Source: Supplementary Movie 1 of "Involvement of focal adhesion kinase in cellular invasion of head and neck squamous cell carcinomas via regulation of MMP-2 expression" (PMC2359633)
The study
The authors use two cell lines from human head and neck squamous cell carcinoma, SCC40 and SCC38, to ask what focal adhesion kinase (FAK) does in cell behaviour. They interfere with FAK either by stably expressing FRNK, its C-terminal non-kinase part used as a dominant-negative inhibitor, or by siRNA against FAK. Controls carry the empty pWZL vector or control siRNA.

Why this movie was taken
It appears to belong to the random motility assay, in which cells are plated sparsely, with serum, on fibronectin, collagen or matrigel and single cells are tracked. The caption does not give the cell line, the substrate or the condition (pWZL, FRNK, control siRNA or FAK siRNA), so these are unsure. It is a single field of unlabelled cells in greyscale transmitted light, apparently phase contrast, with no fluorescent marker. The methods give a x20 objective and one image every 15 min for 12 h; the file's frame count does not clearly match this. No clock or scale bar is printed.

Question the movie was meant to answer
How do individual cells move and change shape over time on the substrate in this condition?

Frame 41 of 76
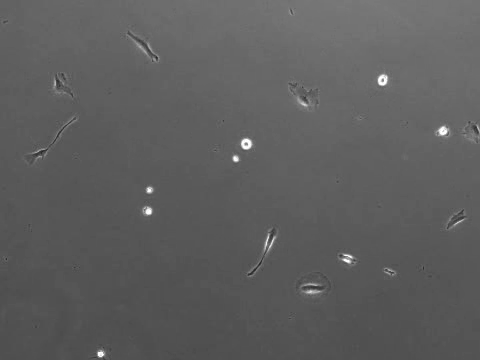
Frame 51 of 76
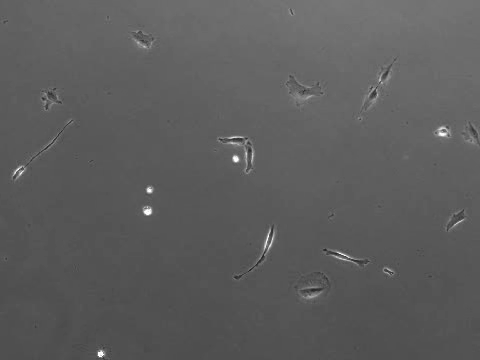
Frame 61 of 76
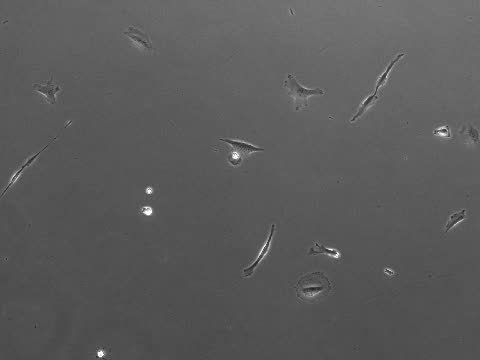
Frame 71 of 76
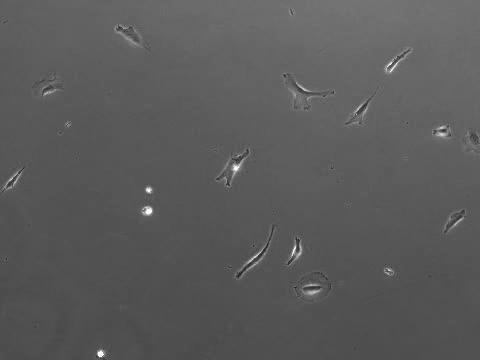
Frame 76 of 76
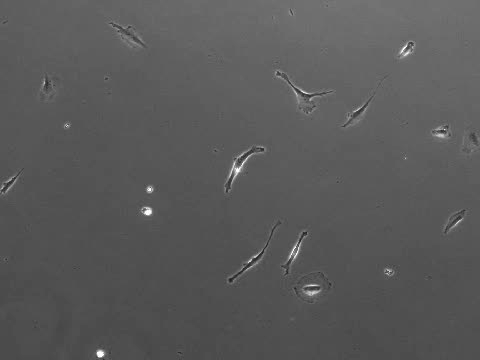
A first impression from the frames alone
Sisters furrow deeply, spread as two bodies at a right angle, then rejoin and act as one cell. Frames: the mother is two lobes at 43, the daughters lie as an L touching at one end at 50-52, one outline is present from 54-56, and that outline then collapses, re-spreads and turns as a unit to 76. Established: an incomplete furrow or uncut bridge can regress and leave a binucleate cell. Inference: this looks like late regression after both daughters had re-spread. The other two dividing cells in the field pull apart. Nuclei are not visible, so close overlap remains possible. If regression is real and more common with FAK inhibited, it would be a phenotype that single-cell motility tracking would miss.

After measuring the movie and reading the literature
Two new sister cells seem to merge again
In one of five filmed divisions, two daughter cells spread apart at a right angle, came back under a single outline about two hours later and then moved as one body, but without a nuclear marker the film cannot tell true re-fusion from two cells lying tightly together.

The test that would decide this, counting nuclei inside one membrane, cannot be run on these unlabelled films. What can be seen is one event among five divisions followed.

A cell in the middle of Supplementary Movie 1 rounds up, furrows into two bright lobes, and its daughters flatten. The file holds 47 distinct images padded to 76 frames, which fits one image every 15 minutes for 12 hours.

The first reader's sequence is there. At frame 48 the daughters are two bodies with a bright gap; at 49-51 they form an L of two spindles. At 53 one daughter folds back, and from 54 to 61 there is one outline that becomes a smooth, tapered body. Furrow to single outline takes about 1 h 45 min. The outline then shrinks onto a neighbouring dead-cell ball in one interval, re-spreads, elongates and carries the ball along. It does not come apart in the remaining 3 h or so.

I measured how bright a barrier must be crossed between the far ends of the dark cell material. It falls from +6 to +15 at frames 48-53 to between -6 and -15 at 54-61, where the mother and a single neighbour also lie. This favours real merging.

Other measurements go against it. In Movie 3 a pair that clearly separates at frame 67 had earlier given the same values, for four consecutive images at 46-51. The second sister pair in our field overlaps the range (down to -9), though it keeps two dark parts until it separates. In Movie 2 a dividing cell looks rounded into one at 43-45 and then shows two bodies. In our cell, from 67 the dark material again falls into two parts, where the ball's glare lies. Area does not help.

I therefore confirm the observation and leave the interpretation open: about 45% late regression or re-merging, 50% close apposition. Any tie to FAK is untested: the movie's condition is not stated.

The passages I read and a keyword search of the paper show nothing on cytokinesis or binucleation. Figure 5, which shows this assay, plots mean speeds only. The nearest known work is furrow regression to binucleate cells after re-spreading of fibroblasts. FAK-Src signalling is needed for abscission in fibroblasts, and late regression and daughter re-coalescence have been filmed elsewhere. A real event here would add one case of a known kind. Nuclear and membrane markers in control and FAK-inhibited cells would settle it.

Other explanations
1. Two sisters tightly apposed or overlapping, about 50%. For: a Movie 3 pair does this and later separates; a Movie 2 division looks rounded into one at 43-45 and shows two bodies later; the four-tipped shape at 69-70 and the two dark parts at 73-75 fit two spindles side by side or end to end. Against: the seamless spell (six images) is longer than the longest such run measured in Movie 3 (four); the collapse at 62 needs both cells to retract together, although both could be touching the ball.

2. One daughter leaves, dies or is lost, about 3%. Against: no second body departs and no new debris appears in the crops; the ball was there before the division.

3. Compression or display artefact, about 2%. The file is blocky with repeated frames, but the change spans many distinct images.

A FAK effect cannot be assessed: the movie's condition is unknown and there is one candidate event. The collapse at 62 may be a response to contact with the ball, which the body then carries about 10 px.

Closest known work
Nearest: PMC6702736 (passages opened): fibroblasts held in suspension with uncut bridges, when re-plated, mostly divide by cytofission, but some become binucleate by furrow regression. Same: regression after re-spreading. Differs: forced detachment, non-transformed or SV40LT fibroblasts, nuclei stained. Left as new, if real: one spontaneous event in an attached head-and-neck carcinoma cell.

PMC5058720 (passages opened): FAK-Src signalling is required for abscission in human fibroblasts; inhibited cells form a narrow bridge that is not cut even when stretched. Differs: the passages read report blocked abscission, not re-fusion.

PMC11090133 (passages opened): human hepatocyte organoids regress the furrow in 5-8% of M phases. Differs: cell type; nuclear and membrane markers.

PMC13047055 (passages opened): daughter re-coalescence after chromatin bridges in engineered mouse cells.

PMC5412395 (passages opened): v-Src causes furrow regression and binucleation in time-lapse.

PMC5823655, PMC9791049, PMC4571092: abstracts only, on integrin control of cytokinesis.

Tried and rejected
Footprint area as a count of cells: rejected, because mother, pair and merged body overlap in size. Seam-brightness barrier as proof of fusion: rejected, because a Movie 3 pair that later separates, and the other pair in this field, give overlapping values. Looking for a seam at 62-75: inconclusive, because the saturated ball covers the place and moves with the cell. The first run of the seam test returned no output and was redone. My first crop cut off the cell and was redone. One paper id opened in error was irrelevant.

